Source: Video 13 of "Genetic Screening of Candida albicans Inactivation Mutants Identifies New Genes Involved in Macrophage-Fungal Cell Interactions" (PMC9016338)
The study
The authors mix the fungal pathogen Candida albicans with cultured macrophages, film them live, and screen a library of conditional fungal mutants for changes in how macrophages recognise and engulf the fungus.

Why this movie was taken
It is a control for the screen, in which fungal cells were stained with the cell wall dye Calcofluor White. Here wild-type Candida (the parental strain in the screen is CAI4) is not stained. The macrophages are probably the mouse line RAW 264.7 used for the screen; the caption does not say. Single greyscale panel, apparently transmitted light only, with no fluorescent marker, labels, clock or scale bar. Screen assays were run at 37°C and 5% CO2 in serum-containing medium, with a 40X objective, a stated ratio of 1 Candida to 4 macrophages, and one image every 5 min for 4 h; the 50 frames fit this, but the caption gives no timing.

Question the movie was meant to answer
Without the dye, how do wild-type Candida cells grow and change shape, and how do they and the macrophages interact over time?

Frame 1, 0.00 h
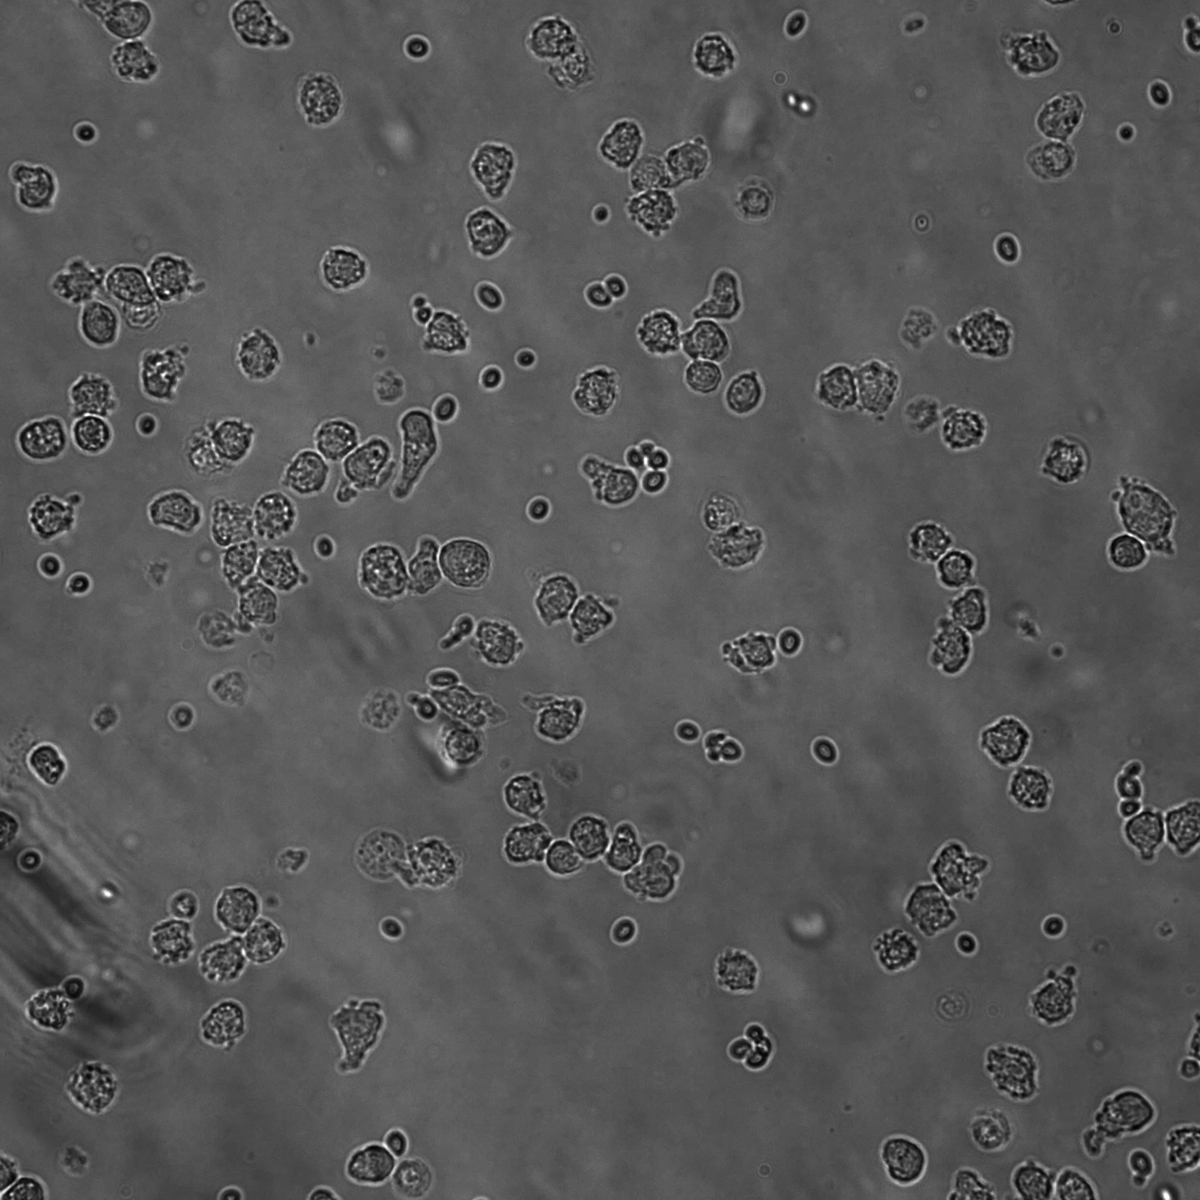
At the start the two cell types have barely engaged: *Candida* is still in its yeast form, and most fungal cells lie free among the macrophages. The yeasts are the small, smooth ovals with sharply refracting walls, some paired or in clusters of three or four, as expected of budding cells whose daughters have not separated. I see no clear hyphae. The macrophages are several times larger and granular with vesicles; most are rounded with knobbly, ruffled edges and a few are elongated, so they have probably not spread fully. The faint, low-contrast bodies could be dying cells or cells out of focus.

From other work, serum, 37°C and CO2 drive yeast into hyphal growth, largely through Ras1-cAMP-PKA signalling and Efg1. Macrophages detect wall mannans and β-glucans through receptors such as Dectin-1, then extend actin-driven membrane around the particle and seal it in a phagosome. Filaments can outgrow that compartment and damage the host cell.

This movie tests how that contest runs without Calcofluor White, which binds chitin and could itself alter the wall or its recognition. Several yeasts already touch macrophages, but contact alone does not show uptake, and without a marker, inside and outside are hard to distinguish.

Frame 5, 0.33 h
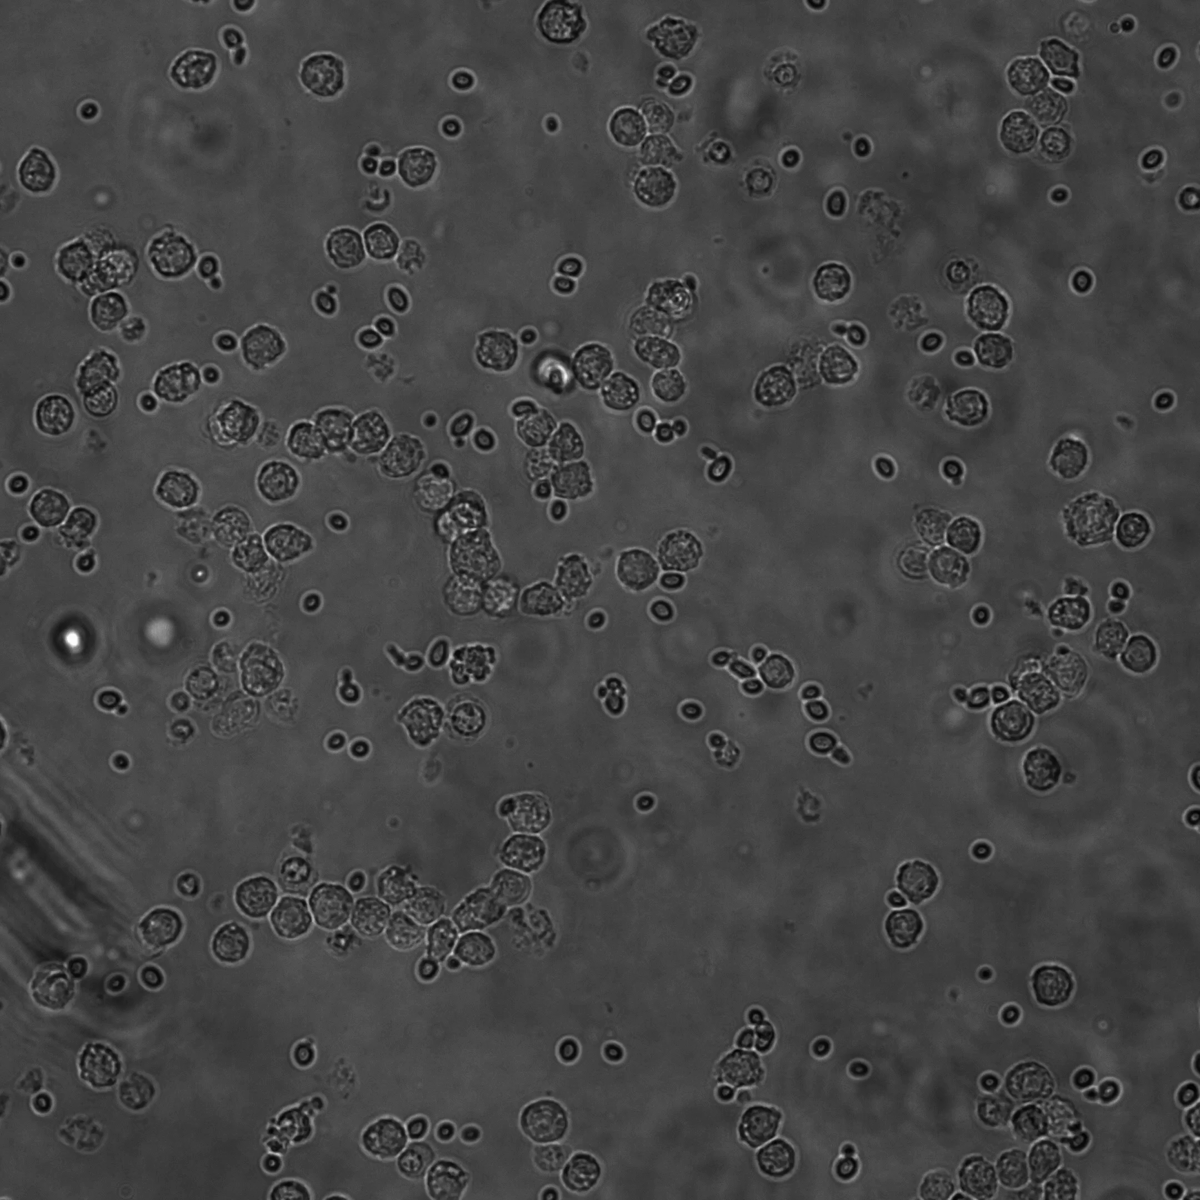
The macrophages lose most of their knobbly edges over these 20 minutes and become smooth, round cells, while *Candida* begins to push out new growth. The elongated macrophages have also rounded, so the population is not yet spreading; its cortex is probably relaxing after handling, or adhesion is still weak. Macrophages shift position and gather into chains mostly in the first 15 minutes, then nearly hold still, which fits settling and drift better than crawling towards prey.

Far more yeasts are now present, but division, which takes an hour or more, cannot explain this; they have probably settled or drifted in. Several now carry a small projection, and one free yeast that was smooth extends a bump that grows over the last few frames. These are too short to tell a bud from a germ tube.

More yeasts press against macrophages, and one overlaps a macrophage's edge, but I cannot show that any has been engulfed.

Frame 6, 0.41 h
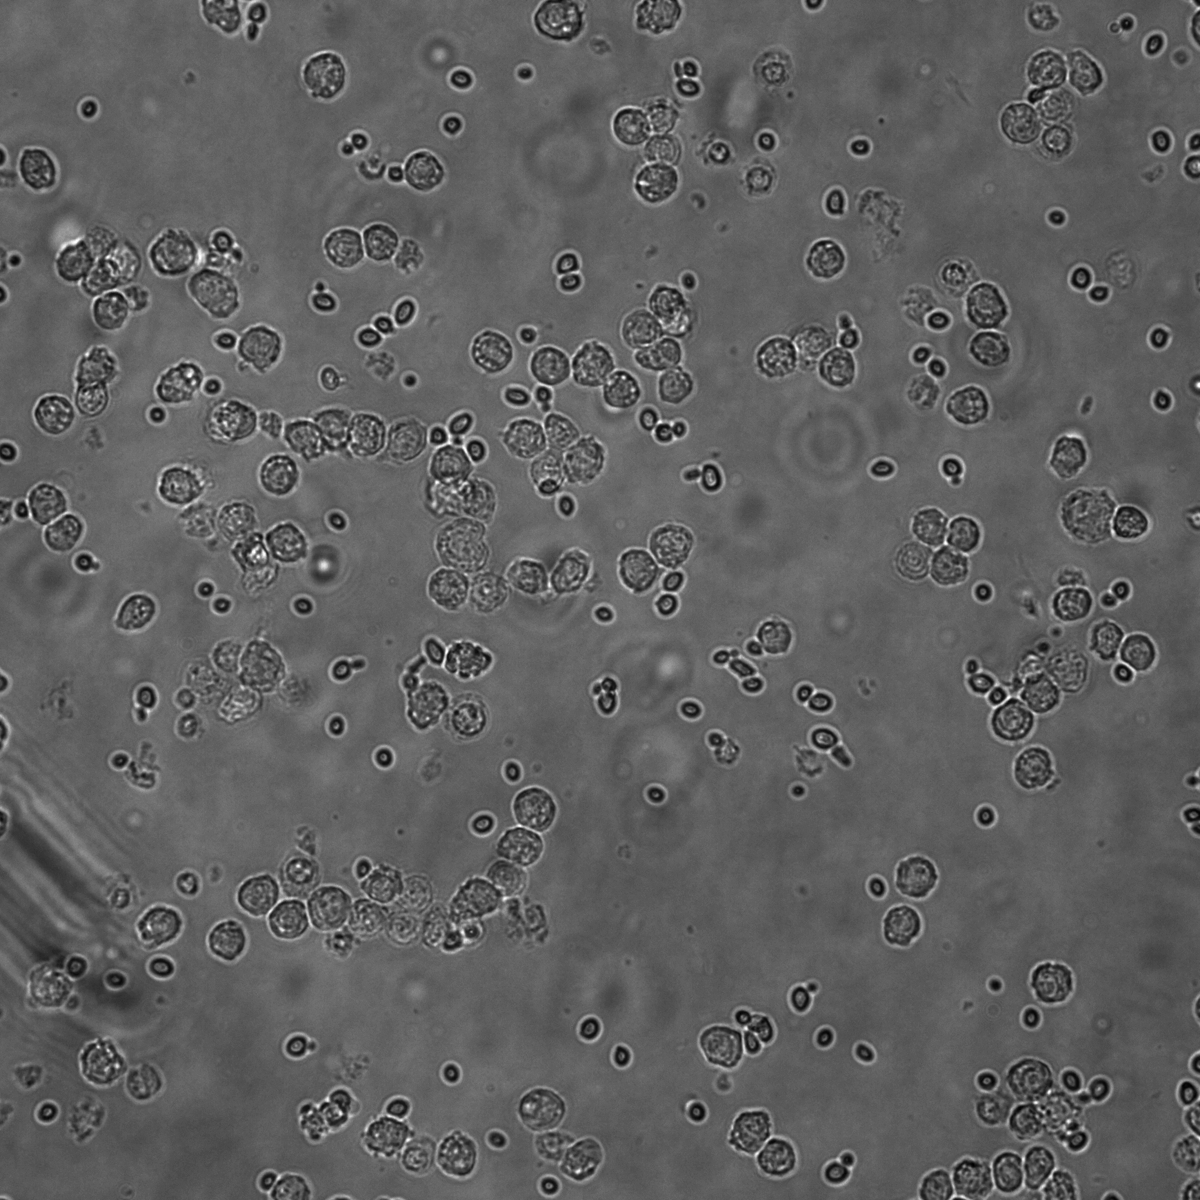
Contact between the two cell types is still loose and reversible, before any firm capture. A yeast lodged between two macrophages now lies clear of both. The yeast that overlapped a macrophage's edge in the central lower chain is gone from it, and a free yeast lies nearby, so that overlap was probably not uptake. Elsewhere a yeast newly overlaps the rim of a faint macrophage in a cluster, and a budded chain now touches two macrophages. Drift probably drives these changes, since free yeasts also shift and turn, and I see no phagocytic cup or lasting adhesion.

Macrophages also keep arriving: a new round cell fills a gap in one chain where a refractile, out-of-focus body had been, consistent with settling. They remain round, so they have not spread.

Yeast projections barely lengthen in these five minutes, and no clear germ tube is visible. Some *Candida* may simply be finishing bud cycles begun before mixing.

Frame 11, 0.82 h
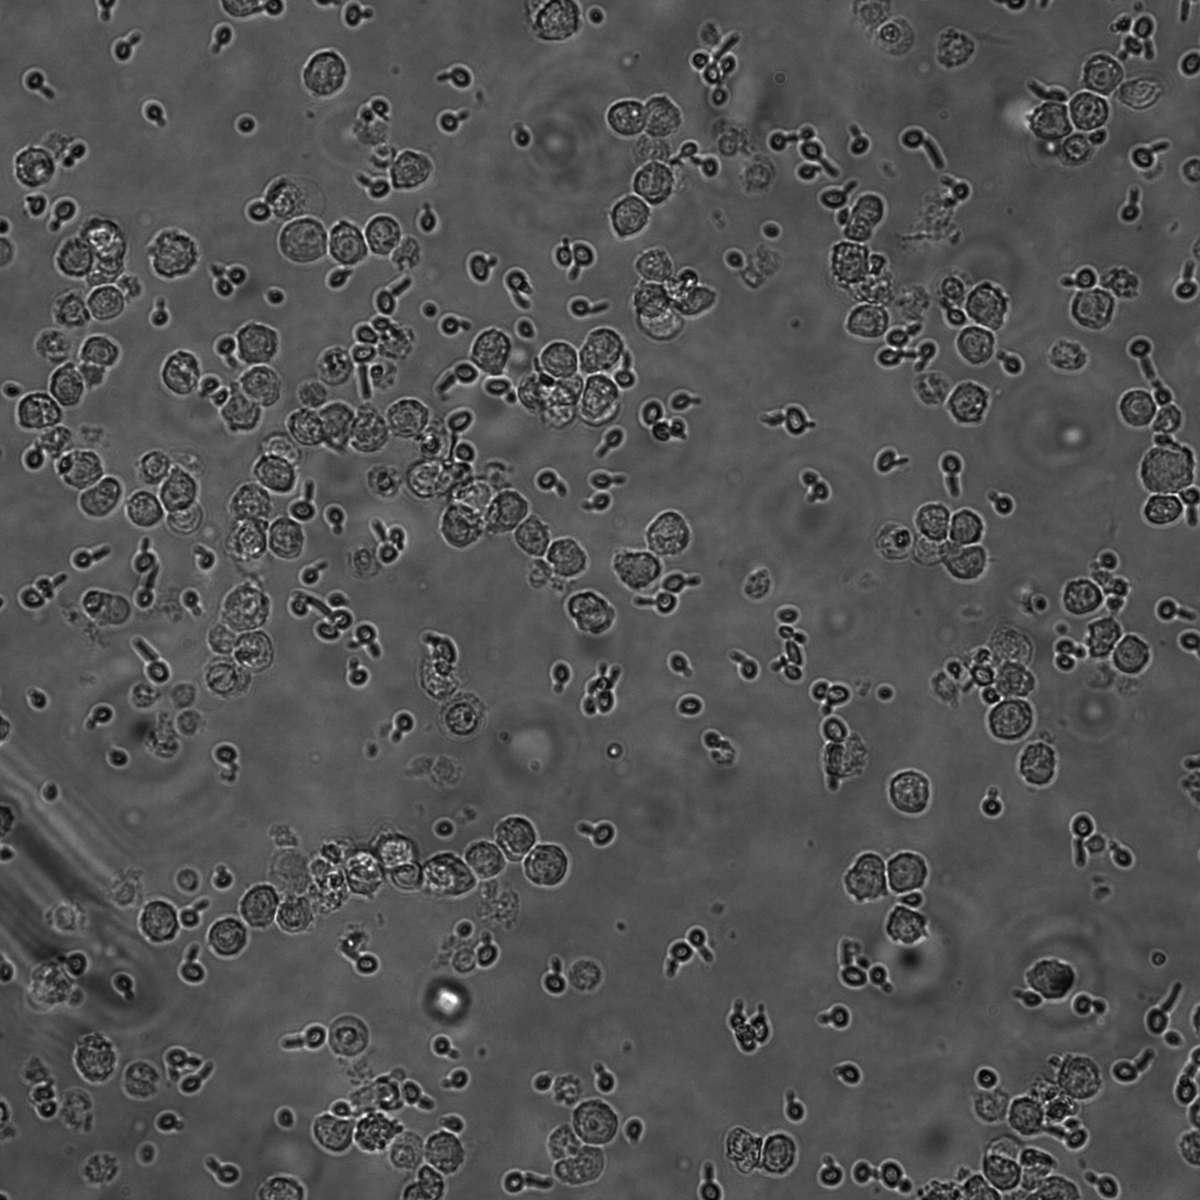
*Candida* has now switched across the population from budding to germ-tube growth. A few tubes are clear by about 0.57 h, they become common by 0.65 h, and now most yeasts carry a slender, nearly parallel-sided projection, the longest exceeding the mother cell. This weakens my suggestion that the projections were mainly unfinished buds, though some short, round ones may still be. Underneath, Cdc42-directed actin and secretion are probably concentrating wall building at the tip. Isolated yeasts germinate too, so macrophage contact is not required; serum, warmth and CO2 are sufficient candidates.

I do not see capture begin. One elongated macrophage left of the central clusters holds smooth ovals within its outline, and a few others show similar bodies, but this cell settles into view at 0.57 h with the ovals already inside. They could be yeasts ingested earlier or ordinary vacuoles. A faint macrophage now lies against one of the longest tubes. Most macrophages stay round and still shift, so drift probably still brings many contacts about.

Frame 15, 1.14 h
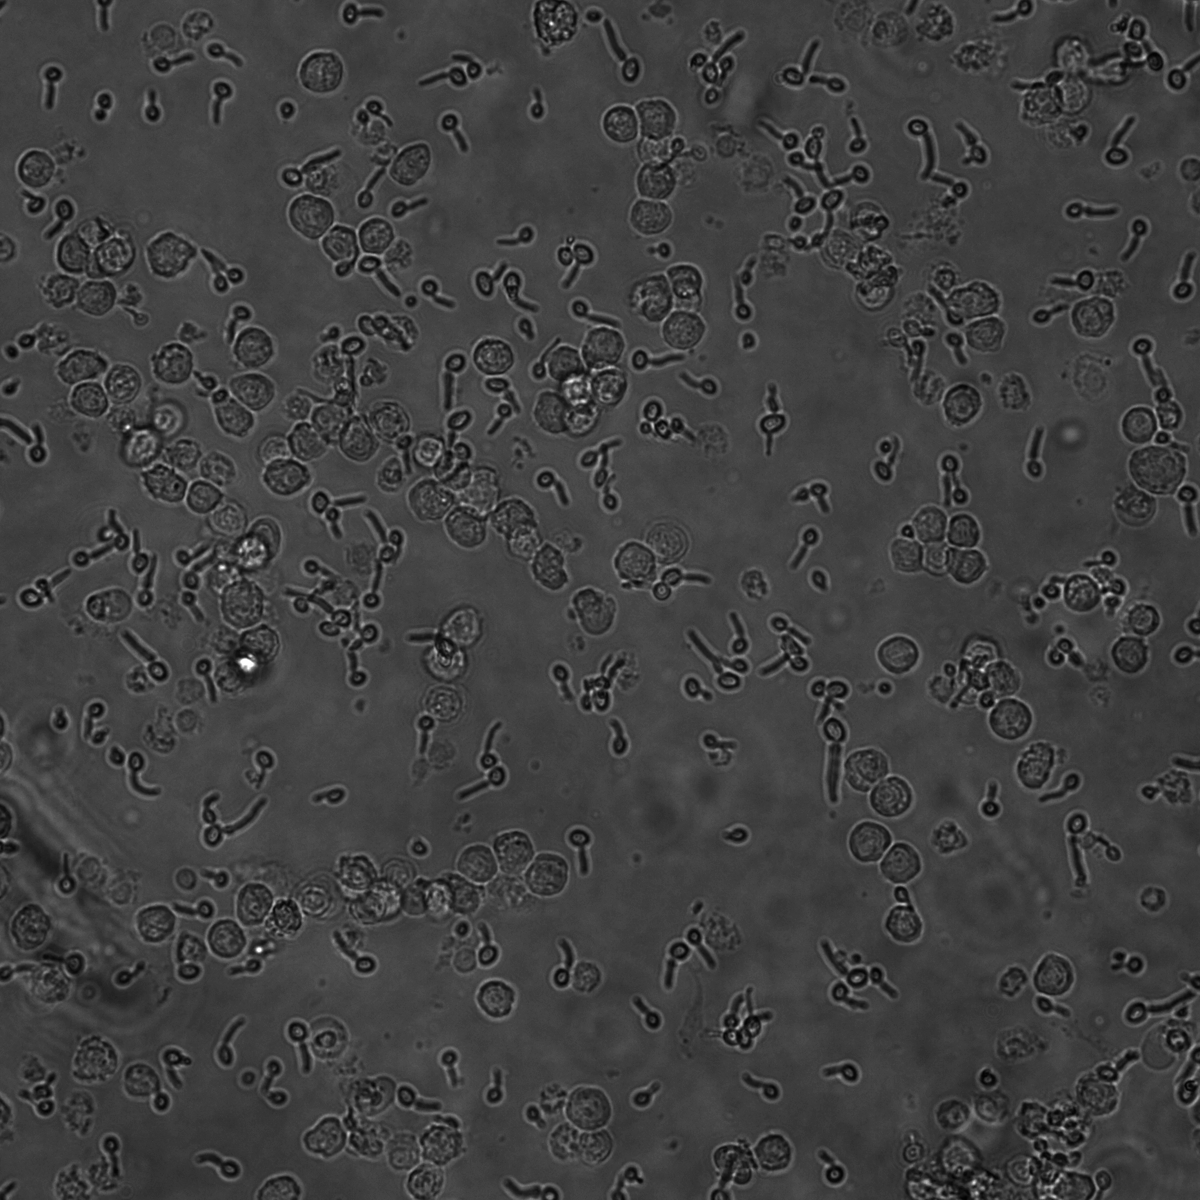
*Candida* is now in sustained polarised growth. Most mothers keep their size while their tubes lengthen by roughly half at nearly constant width, as expected if Cdc42-directed secretion keeps new wall material flowing to the tip. Extension looks fairly steady, without a burst; at this pace a tube adds about one mother-cell width every 40 minutes. Some mothers bear two projections, some tubes curve, and neighbours in clusters now reach or cross one another. A few cells remain short or tubeless, so timing varies.

Macrophages are not yet restraining this growth. They stay mostly round, and the faint one lying against a long tube has separated from it by 0.90 h, so that contact was not capture. A better candidate is the pair right of the central-left clusters: a yeast overlaps their junction, its tube projecting outside from 1.06 h onward. This could be partial engulfment or simple overlap.

The elongated macrophage has shortened and still holds ovals without visible tubes. Either ingestion delays germination or, equally plausibly, these are vacuoles.

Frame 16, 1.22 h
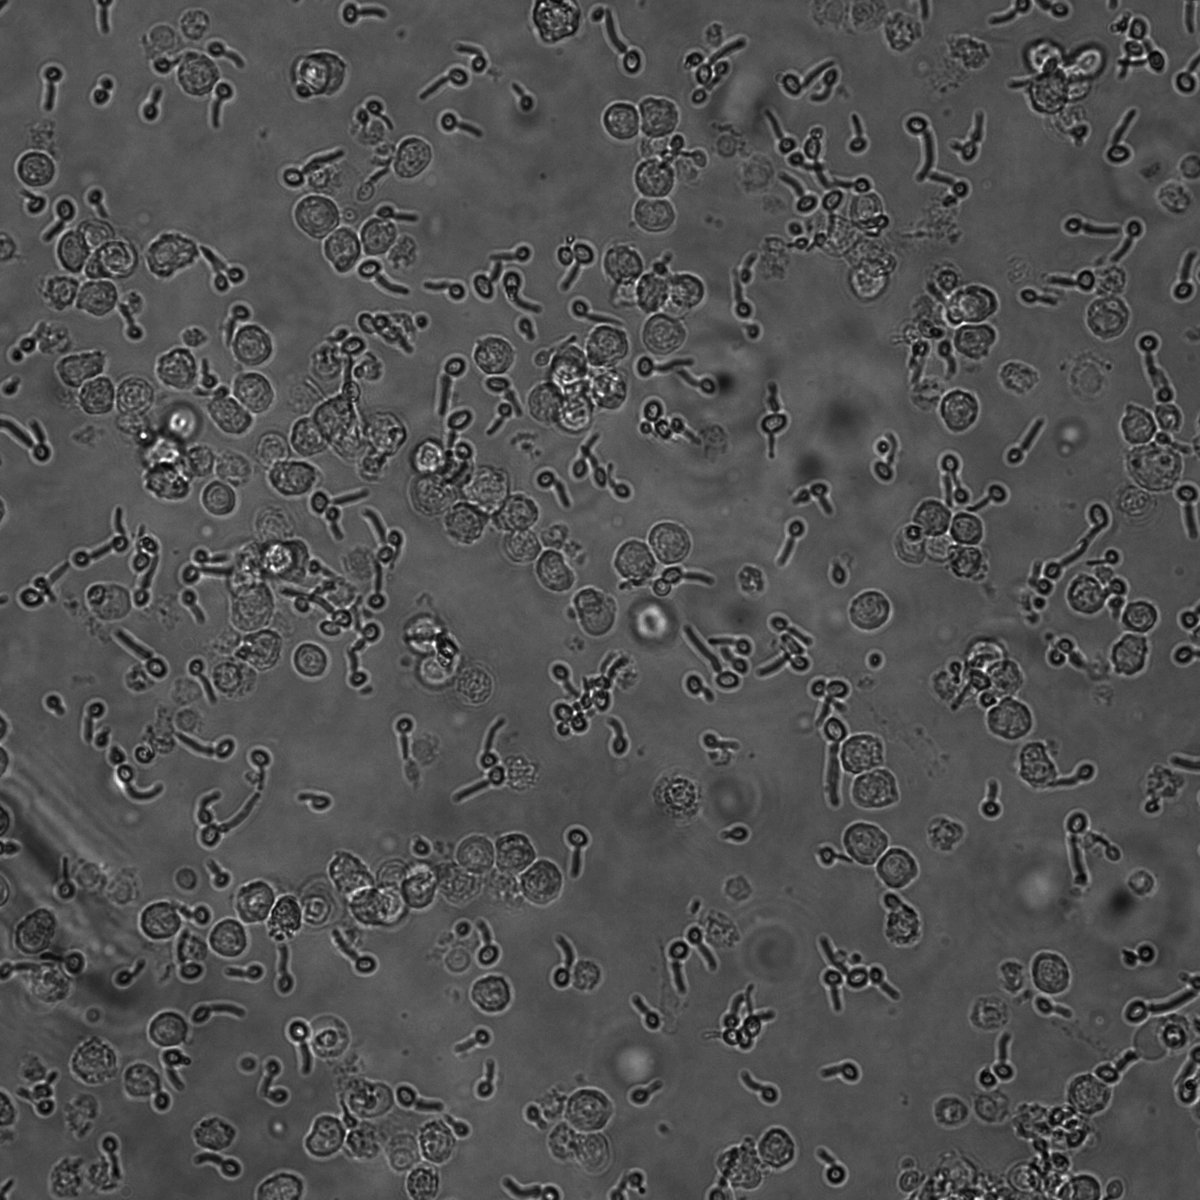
Some macrophages may now be engaging *Candida* more actively, while the fungus simply keeps extending. Toward the upper left, one macrophage that was round draws out a corner that meets a germ tube's tip; elsewhere a smooth pair turns angular as its upper cell closes on a long tube, and lower in the field one macrophage tapers toward the budded yeast it touches. Actin-driven protrusion or adhesion is probably beginning, though passive deformation remains possible.

Stacking of cells in depth can mimic capture. On an isolated macrophage near the upper left, a ringed body like the yeast that lay beside it now sits at the lower edge, but a bright, out-of-focus body has settled over the same cell at the same moment. That, and the absence of a cup, make overlap likelier than phagocytosis.

Tubes lengthen only slightly in five minutes, consistent with steady tip growth. Several macrophages still appear in new places, so drift continues to make contacts. The partial-engulfment candidate right of the central-left clusters has left focus and cannot be judged.

